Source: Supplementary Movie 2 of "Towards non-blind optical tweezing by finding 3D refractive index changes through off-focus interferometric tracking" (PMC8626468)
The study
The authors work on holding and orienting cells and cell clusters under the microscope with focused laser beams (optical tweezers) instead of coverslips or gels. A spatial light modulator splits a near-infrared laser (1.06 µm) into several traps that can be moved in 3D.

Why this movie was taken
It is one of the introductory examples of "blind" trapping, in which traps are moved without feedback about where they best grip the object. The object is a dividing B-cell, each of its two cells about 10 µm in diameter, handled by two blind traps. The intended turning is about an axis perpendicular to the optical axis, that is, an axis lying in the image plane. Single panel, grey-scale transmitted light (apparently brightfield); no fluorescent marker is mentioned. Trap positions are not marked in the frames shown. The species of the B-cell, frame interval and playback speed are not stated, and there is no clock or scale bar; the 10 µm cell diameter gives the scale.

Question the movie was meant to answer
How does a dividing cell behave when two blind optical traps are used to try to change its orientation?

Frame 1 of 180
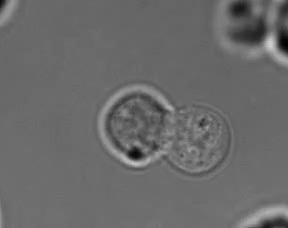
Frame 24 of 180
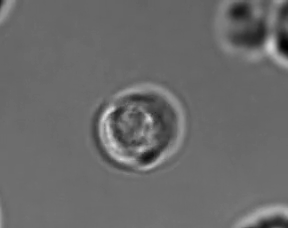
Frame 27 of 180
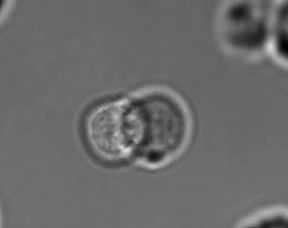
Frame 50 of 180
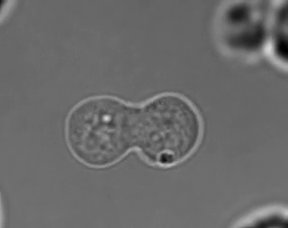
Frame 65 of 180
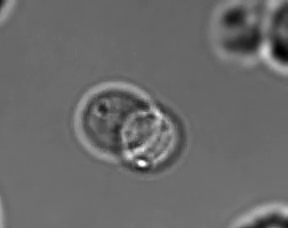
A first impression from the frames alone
The pair leaves the flat state by two routes: recoil first and turn cleanly, or tip while displaced and recoil upright. Seen: in the first uprighting (frames 1-24) the pair is already displaced toward the sister's side, tips there (6-11), then jumps back while steeply tilted (11-16). The fourth (128-154) does the same: it tips while displaced and travels back while standing on end. In the second (47-69) and third (93-113) the pair recoils while still flat, rests, then turns up with little drift and no long hover. All four passages fit this split. Inference: jerkiness, hover and drift may be one process, the order in which sideways strain and tilt are released, rather than separate errors of blind trapping. Four events are few, and the movie starts after the first displacement began.

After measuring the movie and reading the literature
Trapped cell pair: two clean turns, two slips
A dividing cell turned by two laser traps stood up near its resting place in two of four turns and far off to one side in the other two, but those two went off-centre in different ways, so the slipping already described for unguided traps is a likelier account than one hidden order of events.

The movie shows one dividing B-cell, two joined cells, turned end over end by two laser traps. The first reader proposed two routes to upright: recoil first and turn cleanly, or tip while displaced and recoil when steep. What would decide the cause, trap positions and more cycles, is not available, so cause is untested.

Tracking supports the sorting in part. In 2 of 4 passages (2 and 3) the pair overshoots right while flat (+15 and +28 px), snaps back and turns up near its resting place. In the other 2 it is far off centre while tipping (+27 and -46 px) and returns when steep. Frames above 60° are 17, 8, 8 and 20. Debris hardly moves, so this is not the stage.

The displaced passages are not one kind. Passage 1, cut by the movie's start, sits right, tips in place and jumps rigidly left. Passage 4 starts centred; tilt and shift grow together to the left, the right cell edge swinging 65 px while the left moves 20 px. And above 75° the counts are 6, 3, 4 and 17: only passage 4 hovers truly upright.

Two things were missed. All 3 flat recoils (frames 43, 90, 177) also rock backward, so they are slips in angle as well as place. And the pair leaves upright on a regular beat, gaps 42-46 frames for every threshold from 50 to 75°, while its entries are irregular, 47-57, 42 and 32-34. I infer a steady trap cycle.

The likeliest account is ordinary slip. In passage 4 one trap may have taken over: switching off one of two traps makes a bacterium stand along the beam. But the return of passage 4 does not fit a simple ride on a steady trap circle; it needs twice the expected radius and is as well described by a straight line. Traps moved by hand remain possible.

In Movie 1 a single round cell makes 3 of 3 completed excursions with slower departure and faster return. In Movie 3 the cluster jumps about five times without a large jump of the trap crosses that could be followed; its background cannot test stage motion. Neither movie can test the two routes.

The first reader's causal rule stays weak: four events, sorted afterwards, a 2:2 match that chance gives one time in six.

The paper says blind traps often slip off, and its review file says foci slip repetitively, citing Movie 3. I found no account of Movie 2's passages in the text read, Fig. 1 and 2, or the supplements. New is only the description of one pair: a new case of a known kind, of small interest.

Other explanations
1. First reader's causal rule (order of release of strain and tilt sets hover and drift): about 15%. For: displacement while tipping goes with long time above 60° in 4 of 4. Against: a 2:2 split matches by chance 1 in 6 and was drawn after seeing the events; 1 and 4 differ in start, direction and geometry; at 75° passage 1 is nearly clean (6 against 3-4 frames).
2. Operator or hologram moved the traps sideways: about 20%. For: no trap log; the passage 4 return is a near-rigid carry (+45/+47 px) at nearly constant speed. Against: flat recoils also reverse tilt; in Movie 3 the object jumps without a large jump of the crosses that could be followed.
3. Stage, camera or splice artefact: under 2%. Debris moves 1.5 px or less.
4. Body asymmetry alone: under 5%. Passages 1 and 3 share orientation, as do 2 and 4, but the split is 1+4 against 2+3. It may set overshoot size (+28 at frame 88 and +30 at 176, against +15 at 43).

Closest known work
Nearest: PMC5159804 (opened): E. coli held flat by two holographic traps stands up when one is switched off. Same: one trap gives uprighting. Differs: deliberate, bacterium, no cycling. Left as new: only the passage-by-passage description of slip in one cell pair.
PMC8626468 (opened; source): slip of blind traps stated; Movie 2 passages not analysed in what was read.
PMC5458125 (opened): objects align with high-intensity gradients; dimers turned with shaped light.
PMC7612066 (opened): pitch rotation by changing the depth of one of two traps; 3 µm particles.
PMC6911073: seen in search only, not opened.

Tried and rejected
Stage drift in Movie 2 (rejected). Two-disc Hough fit (failed on tilted frames). A second edge-threshold tilt measure misfired near frame 97, giving a false 90° and +34 px; discarded there. Passage 4 return on a steady trap circle (not supported). Hover of passage 1 at 75° (nearly vanishes). Movie 3 background specks as a stage check: shift was exactly 0 at every jump and the field looks largely unchanged from first to last frame (correlation 0.87), so they may be dirt on the optics and do not exclude stage motion there. Body phase as sole cause (rejected). First run of a check stopped after the timing table (no passage-wide values at 80°); the rest was run in a check. Seven literature searches gave no paper describing this pattern.

